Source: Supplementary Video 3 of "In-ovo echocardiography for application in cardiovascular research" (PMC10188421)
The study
The authors test whether a small-animal ultrasound system (Vevo 3100, MX700 probe, 50 MHz centre) can assess heart structure and function in non-anaesthetised chicken embryos inside opened eggs at embryonic days 8 to 13.

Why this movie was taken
It belongs to the metoprolol (beta-1 blocker) experiment at embryonic day 13. The printed label "Meto Iso Egg, 11 base" indicates the baseline recording, before the drug; "Iso" is not explained. A companion movie was presumably taken 10 min after 400 µg metoprolol was pipetted onto the chorioallantoic membrane. Single greyscale B-mode panel: brightness is echo strength, with no stain or flow colour. The intended plane is a modified five-chamber view (both ventricles, both atria, aorta), but no structure is labelled in the frames. The depth scale at right runs from 2 to 10 mm. Printed are 34.1 °C, 1/2X playback and a 100-image counter; no elapsed time is shown. The green trace and BPM readout are not explained and should not be taken as heart rate.

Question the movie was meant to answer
How do the heart's walls and chambers move and change size over the beat at baseline, as a reference for comparison with the treated state?

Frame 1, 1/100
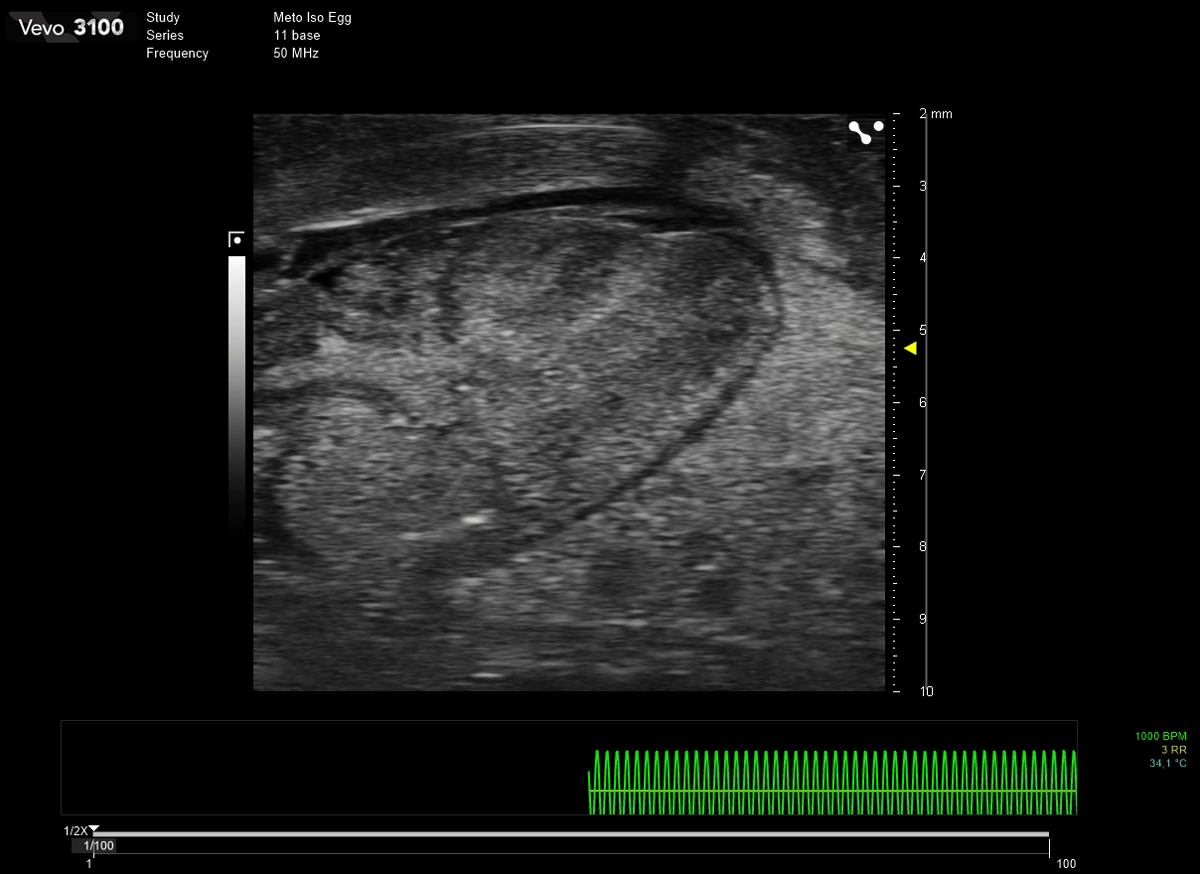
This is the heart of a day-13 chick embryo, still in its egg and unanaesthetised. By this age a chick heart has two ventricles and two atria, although openings in the atrial septum still let blood cross, because the chorioallantoic membrane, not the lungs, handles gas exchange. Pacemaker cells start each beat; the atria contract and top up the ventricles, then calcium release in ventricular myocytes drives ejection into the great arteries. Beta-1 receptors can raise rate and force through cAMP, so metoprolol tests how much this embryo relies on that drive. This recording is the reference before the drug.

Here the heart lies obliquely, its tapered end probably the ventricular apex, within a narrow echo-poor border that is probably pericardial fluid, perhaps with some thin wall. Mottled echoes fill the ventricular region, so wall and cavity are hard to separate; avian red cells are nucleated, and blood at 50 MHz can scatter about as strongly as myocardium. The rounded, evenly speckled compartment near the base, deep to the ventricles and partly rimmed by a dark band, is probably a blood-filled atrium. It looks full, but one frame cannot establish whether it is filling or about to empty, nor the ventricular phase.

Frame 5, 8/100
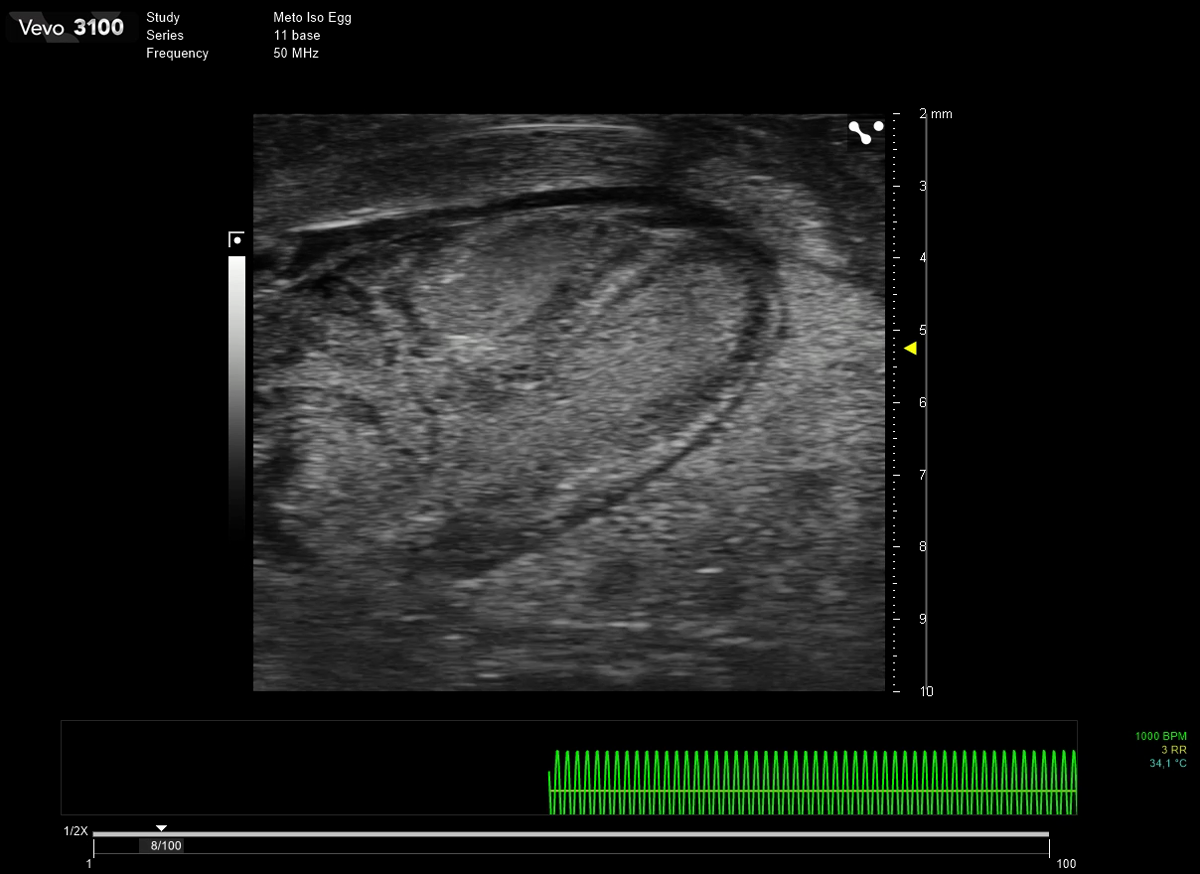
The ventricles are filling while the atrium empties, so the first frame now looks close to end-systole, with the ventricles contracted and the atrium full. The rounded atrial compartment at the base loses its smooth outline and becomes smaller and irregular. In the ventricular region, coarse mottling gives way to two areas of fine, even speckle, probably the blood-filled cavities, separated by an oblique band that is probably the septum. As relaxing myocytes return calcium to the sarcoplasmic reticulum, the inner trabeculae likely spread apart and admit blood, leaving a thinner, darker outer wall visible along the apex and deep side.

The heart's outer contour changes much less than its interior, consistent with blood shifting from atrium to ventricles inside the pericardium. In younger chick embryos atrial contraction supplies much of the filling, but these frames cannot separate active atrial emptying from passive flow, and motion through the imaging plane may add to the change.

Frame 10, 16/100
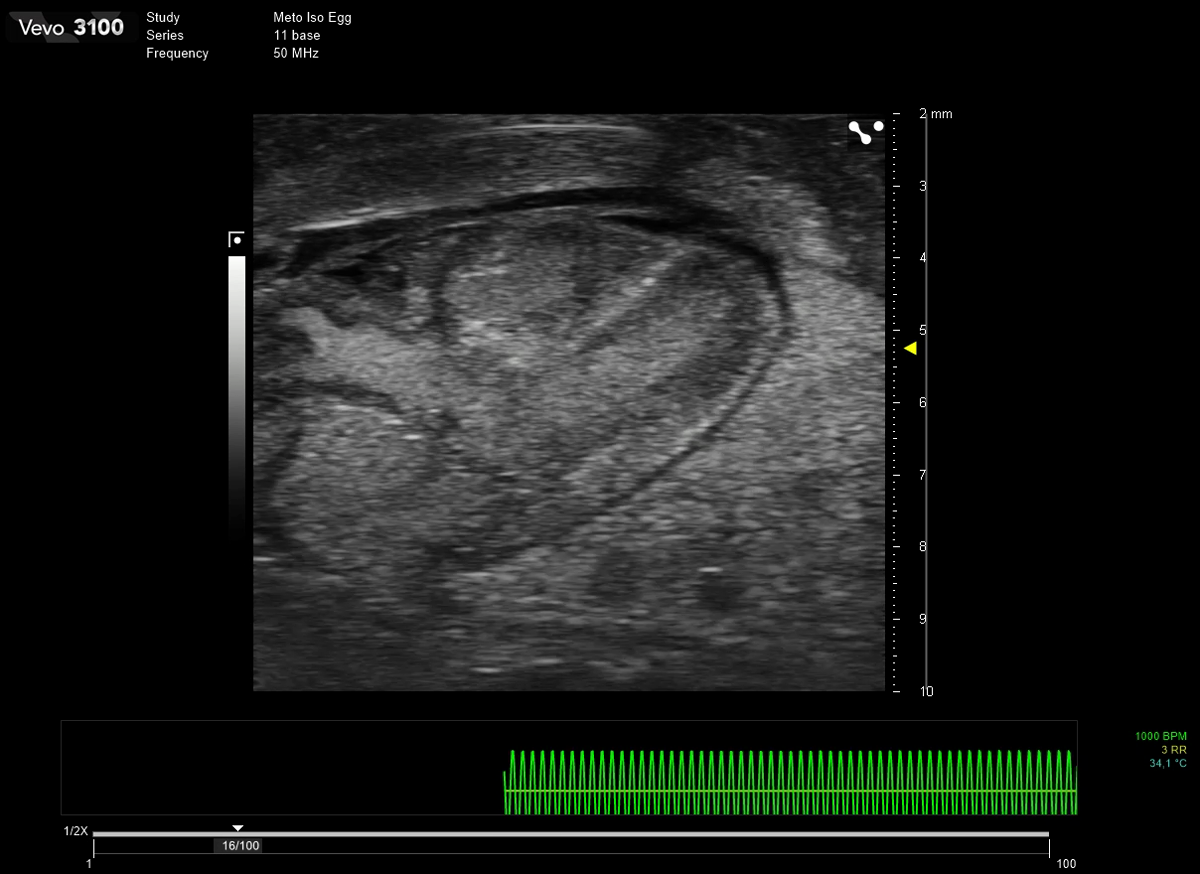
The ventricles have moved from filling into ejection. The superficial ventricular cavity becomes smaller and more sharply bounded as darker tissue thickens around it and toward the septum, while the deeper cavity narrows inside a broader wall. Early in the interval these cavities are still broad, and a fine dark line crosses the narrow passage from the deeper cavity toward the base. That line disappears as a smooth, strongly scattering channel opens there and widens quickly, probably the aortic root or outflow tract receiving blood. A thin barrier that goes when the channel opens is probably the closed outflow valve, darker than the echogenic blood around it, though its leaflets are not seen separately. Calcium-activated myocytes are presumably shortening and thickening the walls, raising pressure enough to close the atrioventricular valves and push the outflow valve open.

Deep to this channel, the probable atrium regains a rounded, evenly speckled interior, so it is refilling while the ventricles empty. Its border with the ventricles also shifts toward the apex, which suggests the contracting ventricles pull the base down and help draw venous blood in. Some of the channel's appearance could come from the outflow swinging into plane.

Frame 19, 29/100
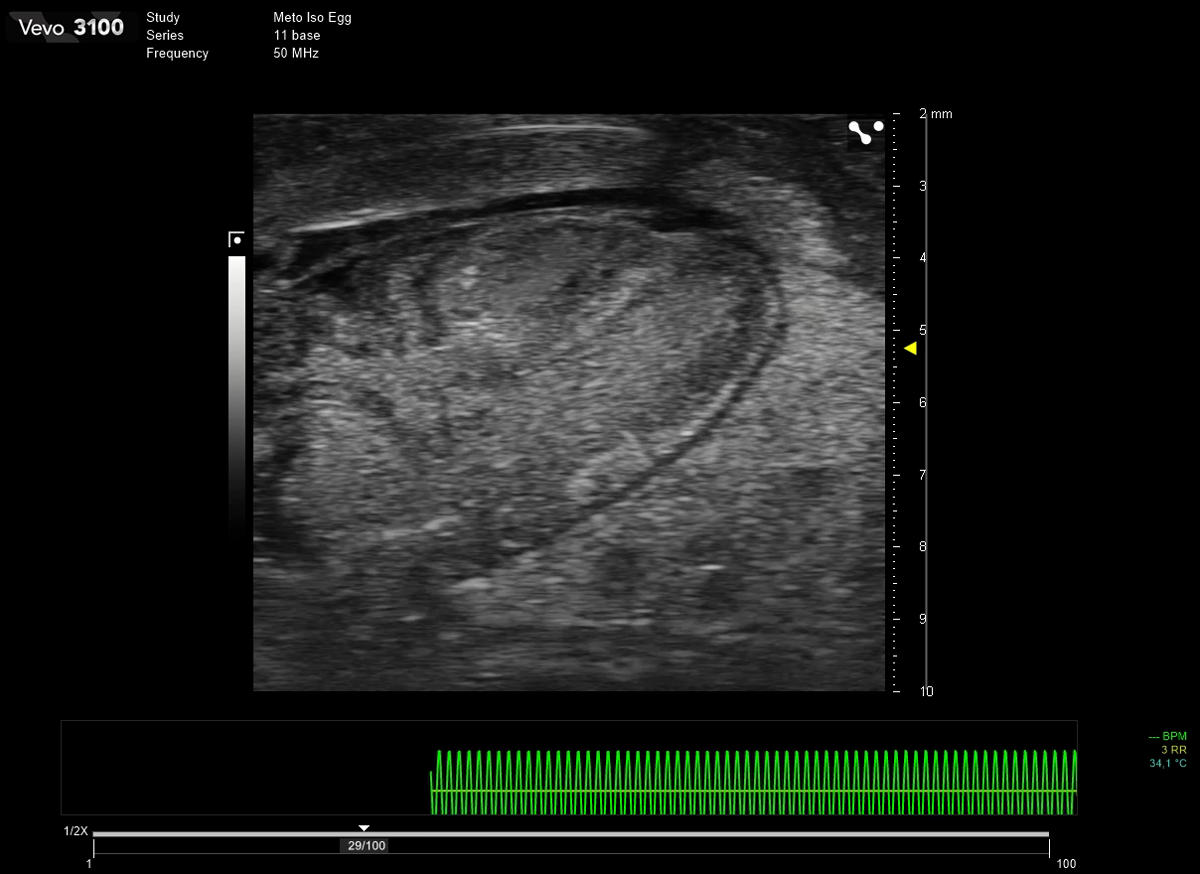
The ventricles finish ejecting, relax and begin to refill, so this heart has gone through a little more than one full beat since the first frame. Early on, the outflow channel stays wide while the ventricular cavities shrink. A fine dark line then reappears across its mouth at about 21/100, probably the outflow valve closing, and the channel narrows and breaks up as the ventricles take on the coarse mottling seen at the start. This supports reading that state as close to end-systole: the squeezed trabeculae probably hold little blood between them. Filling of similar appearance recurs about 21 images apart, but with no time scale this gives no heart rate.

The rounded atrium stays full until the last image or two. Only then do its rim and the dark band beside it become less distinct, while fine speckle spreads through the ventricles and their outer wall thins. The strong echo at the deep atrioventricular junction starts back much earlier: it drifts roughly 0.3 mm toward the base while the atrium is still full, then moves faster as filling starts, suggesting recoil as the myocytes relax. Falling ventricular pressure probably opens the atrioventricular valves, so early filling may be largely passive. An atrial contraction cannot be distinguished here.

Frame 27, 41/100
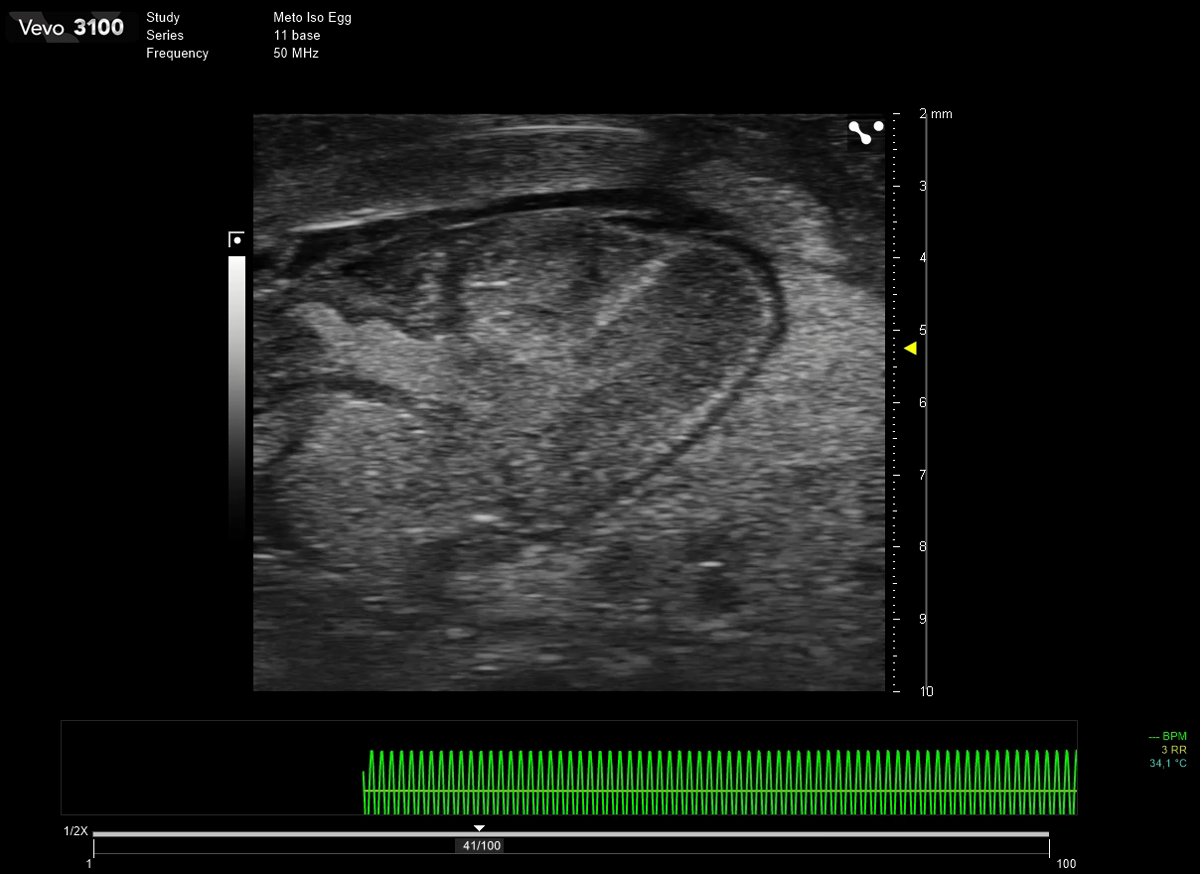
The ventricles complete filling and go into a second ejection, repeating the earlier sequence. At first their cavities stay broad and evenly speckled on either side of a crisp oblique septum, while the atrium beside them is poorly outlined and presumably near its emptiest. The outflow channel then opens at the base within a few images and stays wide. Its deep end points toward the larger, deeper cavity, so this is probably the left ventricle feeding the aorta, and the superficial one the right.

By now dark muscle has thickened inward from the apex and along the septum, squeezing the deeper cavity, and trabeculae break up the superficial one. The apex hardly moves, whereas the strong echo at the deep atrioventricular junction lies closer to it and the atrium is round again. That supports ventricular shortening by base descent, helping the atrium refill. Out-of-plane motion may contribute, but the repeat suggests a regular baseline beat.

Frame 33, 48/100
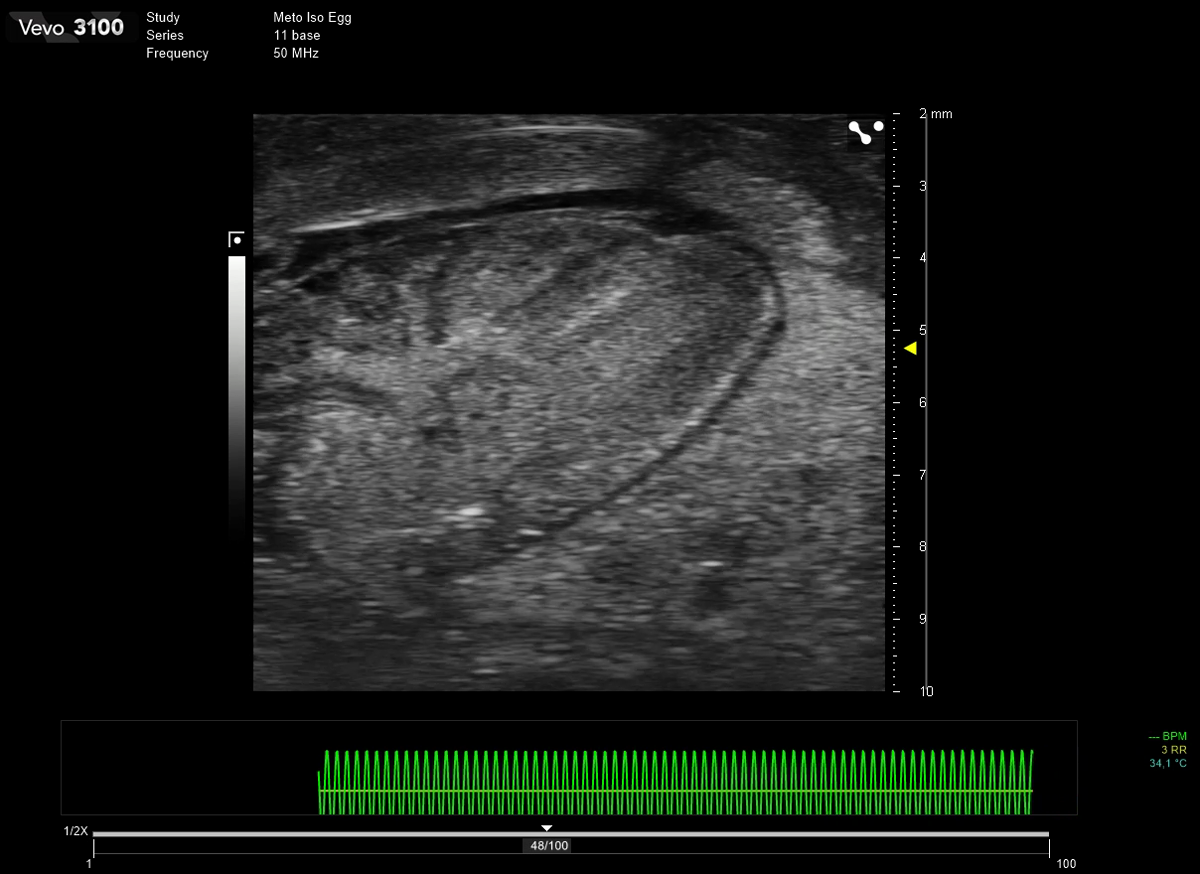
The ventricles end their second ejection and begin to relax, but do not yet visibly refill. The outflow channel stays broad at first; then, at about 44/100, a fine dark line spans its mouth, and the channel shortens and loses its crisp edges. This fits falling flow and probable closure of the outflow valve. Dark, thickened muscle around the deeper cavity next starts to give way to finer, brighter speckle, while the atrium keeps its arched rim and stays round and full to the end of the interval.

This order suggests that the myocytes relax before blood leaves the atrium: calcium reuptake is lowering ventricular pressure toward the point where the atrioventricular valves open. Some early brightening may come from the muscle itself, since in adult mammalian hearts relaxed myocardium scatters more strongly than contracted muscle. The deep junctional echo drifts roughly 0.3 mm baseward, consistent with recoil beginning before any inflow. The same phase was reached about 21 images earlier, supporting a steady baseline rhythm.

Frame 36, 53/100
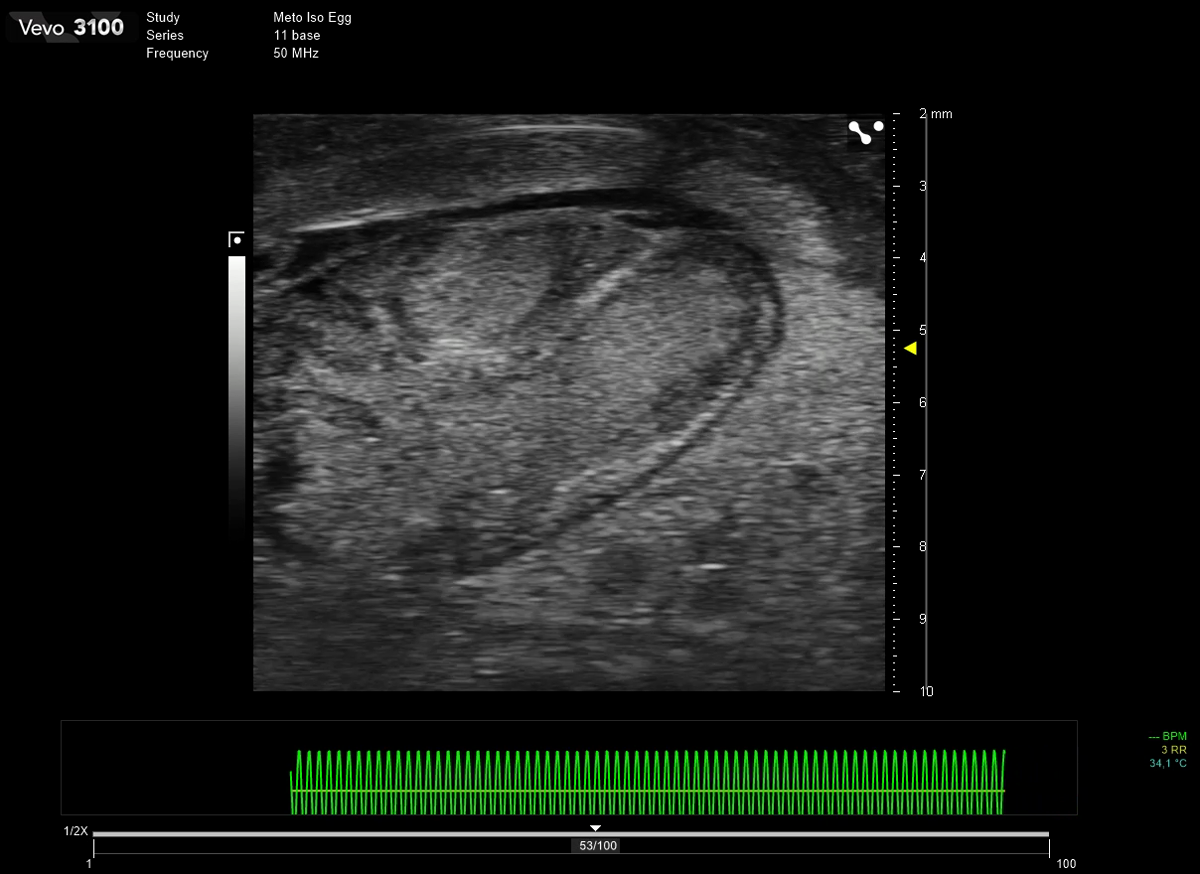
The ventricles take in most of their blood early in this interval and then nearly plateau, still filled and relaxed. The superficial cavity, probably the right ventricle, emerges first as a patch of fine, even speckle. The deeper cavity, probably the left, then broadens toward the apex. Between them the septum sharpens into a bright oblique streak backed by darker muscle, as blood probably spreads the trabeculae and separates the cavities from the wall. The last images differ little.

Meanwhile the atrial outline stays indistinct, and the strong echo at the deep atrioventricular junction stretches toward the base and fades. This fits the base recoiling over the atrial blood as the myocytes lengthen, although the echo may simply leave the imaging plane. Rapid filling followed by little change suggests relaxation does much of the work, with pressures then nearly equal. A late atrial contraction is not resolved, so its contribution remains open.

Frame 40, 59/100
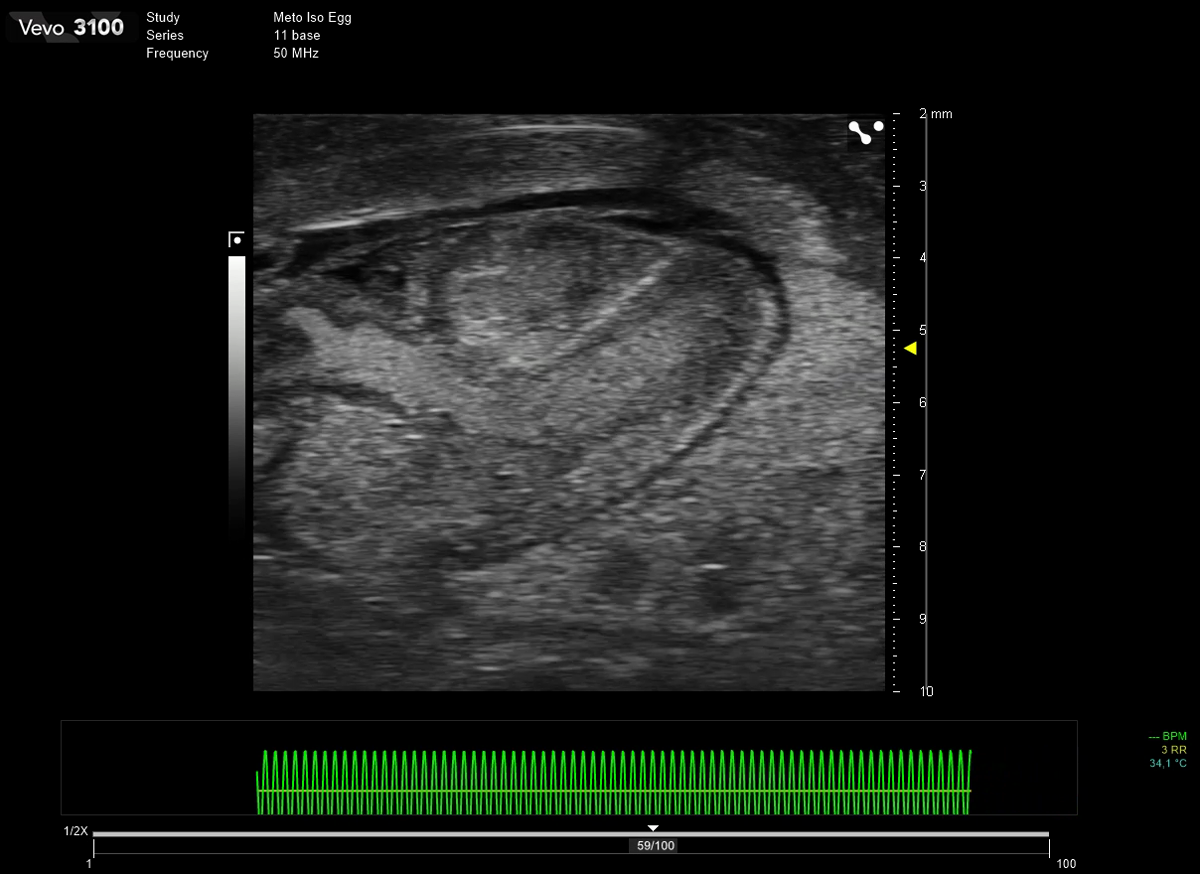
The ventricles leave their filled plateau and begin a third ejection. They hardly change at first; then the base starts moving toward the apex and the outflow channel is faintly visible, before it opens clearly and lengthens within a few images. The channel now runs into the deeper cavity, strengthening the left ventricle-to-aorta reading. Its even echo probably comes from blood uninterrupted by trabeculae.

Darker muscle broadens around the apex and deep wall as the deeper cavity narrows, while the superficial cavity's basal edge shifts apexward but stays fairly large, so this is probably early to mid-ejection. Activated myocytes are presumably shortening along the ventricle as well as thickening its wall. At the same time the atrium regains its rim and rounded speckled interior, consistent with base descent drawing in venous blood. I see no distinct atrial squeeze before ejection, though one could fall between images or out of plane. The sequence again repeats after about 20 images, supporting a regular baseline.

